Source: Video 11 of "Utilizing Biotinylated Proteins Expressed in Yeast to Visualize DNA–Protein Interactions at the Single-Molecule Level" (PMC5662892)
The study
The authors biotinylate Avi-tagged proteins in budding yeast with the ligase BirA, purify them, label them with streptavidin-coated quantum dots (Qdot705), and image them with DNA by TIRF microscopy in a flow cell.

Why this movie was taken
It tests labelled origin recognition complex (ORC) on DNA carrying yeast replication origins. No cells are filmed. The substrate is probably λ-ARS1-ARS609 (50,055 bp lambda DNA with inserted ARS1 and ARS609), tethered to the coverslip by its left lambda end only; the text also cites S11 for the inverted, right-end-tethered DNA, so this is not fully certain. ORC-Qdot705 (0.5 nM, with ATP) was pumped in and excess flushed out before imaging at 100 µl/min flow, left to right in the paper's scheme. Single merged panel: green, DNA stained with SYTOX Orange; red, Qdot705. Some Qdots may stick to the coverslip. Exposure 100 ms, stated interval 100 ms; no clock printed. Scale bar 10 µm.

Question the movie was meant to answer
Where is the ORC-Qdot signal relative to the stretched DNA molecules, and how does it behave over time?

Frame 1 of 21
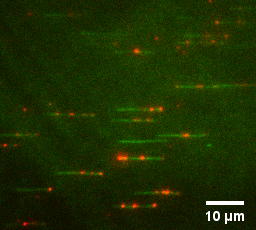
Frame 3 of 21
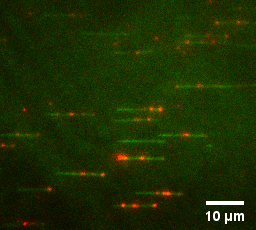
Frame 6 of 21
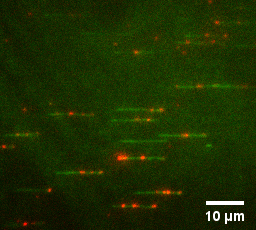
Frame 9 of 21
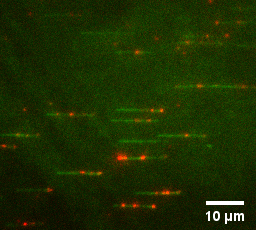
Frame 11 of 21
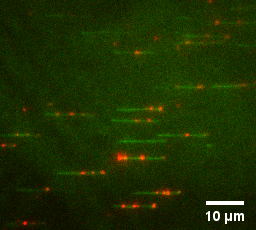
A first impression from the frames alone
ORC recurs at similar fractional positions (about 0.5, 0.75 and 0.95-1.0) on separate DNAs. Seen: measured from the upstream end, ORC spots repeatedly fall near mid-length, near three-quarters and at or near the free end. Individual molecules carry different subsets of these positions, and mid-length spots return to their places through the 2 s. Known: ORC binds ARS elements and also AT-rich DNA. Inference: sequence-set sites would give such recurrence, and partial occupancy would give the subsets. The ARS positions on this substrate are not given, extension is not uniform along a flow-stretched chain, and few molecules are in view, so origin specificity remains open.

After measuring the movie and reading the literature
Yeast ORC gathers at set places on DNA
On separate stretched DNA molecules the yeast origin-binding complex is often found near the middle, near three-quarters and near the free end, a pattern too thin to prove from this short movie alone but plotted by the authors from many more molecules.

The origin recognition complex (ORC) marks where yeast DNA replication starts. Here quantum-dot-labelled ORC sits on lambda DNA held at its left end and stretched by flow. The first reader saw spots recurring near the middle, three-quarters and free end.

This movie alone does not prove the two interior clusters. Without the free-end spots, a window-free pair count is near chance (12 against 10.3, p = 0.31), and moving the DNA ends by two pixels changes how many spots match the paper's peaks (7 to 15 of 26). What is seen is the free-end cluster (7 of 9 molecules), middle spots (7 of 9) and three-quarter spots (4 of 9), with 8 of 26 spots elsewhere. Fifteen of 26 lie near the paper's peaks against 5.8 by chance, but this field belongs to that paper, so the match is not independent. Jitter rises to the right, as a left tether requires, and one DNA carries no spot.

Two other fields, assigned to substrates by content, both show recurrence without the free end (p = 0.001 each). On inverted DNA, 7 of 12 molecules have a spot near one-third, against 1 of 19 left-tethered molecules (p = 0.002), and a stretched-chain model puts ARS609 there. On ARS1-only DNA the three-quarter window holds spots on 2 of 10 molecules against 4 of 9 here, which is not significant (p = 0.35), and 2 of 12 inverted molecules also have one. So sequence-set binding is likely, but these fields do not show that ARS609 is needed. Nor can they separate ARS1 from AT-rich DNA beside it: the middle mean, 0.523, fits the AT-rich block at least as well. AT-rich DNA alone would also mirror on inversion. ORC on plain lambda or mutant-origin DNA, the deciding test, was not available.

The free-end spots lie at about 0.95 whichever end is free, but on 4 of 12 molecules instead of 16 of 19 when the AT-poorer end is free (p = 0.007). Crowding on slack DNA and sequence may both contribute; direct end binding is untested.

The paper reports all of it. Figure 4D is this field with arrows. Figure 5B plots 308 positions with peaks near 27, 38 and 49 kb; Figure 5A lacks the 38 kb peak; Figure 6C shows inverted DNA. The text gives the insertion sites, stretching shift and AT-rich caveat. The nearest other paper opened, PMC7998030, shows origin preference lost on origin mutation. The finding is ordinary and not new.

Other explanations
(1) Uniform binding: not excluded for the interior spots of this movie alone (p = 0.31); under 3% over the three fields and the paper's histograms. (2) AT-rich sites alone, no ARS preference: about 25%. For: AT-rich DNA at about 23-29, 34-41 and 48 kb (Figure S4) covers all three clusters and would also mirror on inverted DNA, so the mirror shift does not separate it from ARS binding. Against: the paper's 38 kb peak is absent without ARS609 (Figure 5A against 5B). (3) Slack-chain crowding or DNA-end binding at the free end: about 50% as a contributor. For: mean position 0.952-0.960 in all three fields whichever λ end is free. Against its being the whole cause: 4 of 12 against 16 of 19 molecules when the AT-poorer end is free. (4) Qdots stuck to glass: plausible for off-DNA spots and the nearly still 0.23-0.25 spots; not for clusters whose jitter rises down the chain. (5) Channel bleed-through: under 2%; a bright DNA (y=141) has no red.

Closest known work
PMC5662892 (source, opened): same field, same three peaks, same reading; nothing is left as new. PMC7998030 (opened) is the nearest other paper: yeast ORC on 21 kb DNA is over-represented at an inserted origin, loses this when the origin is mutated, and also binds elsewhere; differs in optical trap, dye label, unknown orientation and artificial origin. PMC13144144 (opened at search terms): ORC-ssDNA complexes generally need about 40 nt or more, which speaks against a 12-nt λ overhang (length from general knowledge) explaining free-end spots. PMC9399094 and PMC7329347 (opened at search terms): no matching positional passage. PMC10593741 (abstract only): ORC halted at origins. Duzdevich 2015 (Mol Cell), cited by the source for AT-rich λ binding, was not found and not read.

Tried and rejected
Fixed-window centroids gave unreliable jitter and were replaced by Gaussian fits. Cut-off, overlapping or short DNAs were dropped, as were spotless ones from denominators. The first Fisher test used a mistyped 1 of 10; corrected in a check to 2 of 10, p = 0.35. My earlier statement that the three-quarter cluster moves wholly to one-third is withdrawn: 2 of 12 inverted molecules still have a spot at 0.80-0.81. The test using the paper's windows is partly circular and sensitive to end placement; a window-free test was added and did not support the interior clusters in this movie.

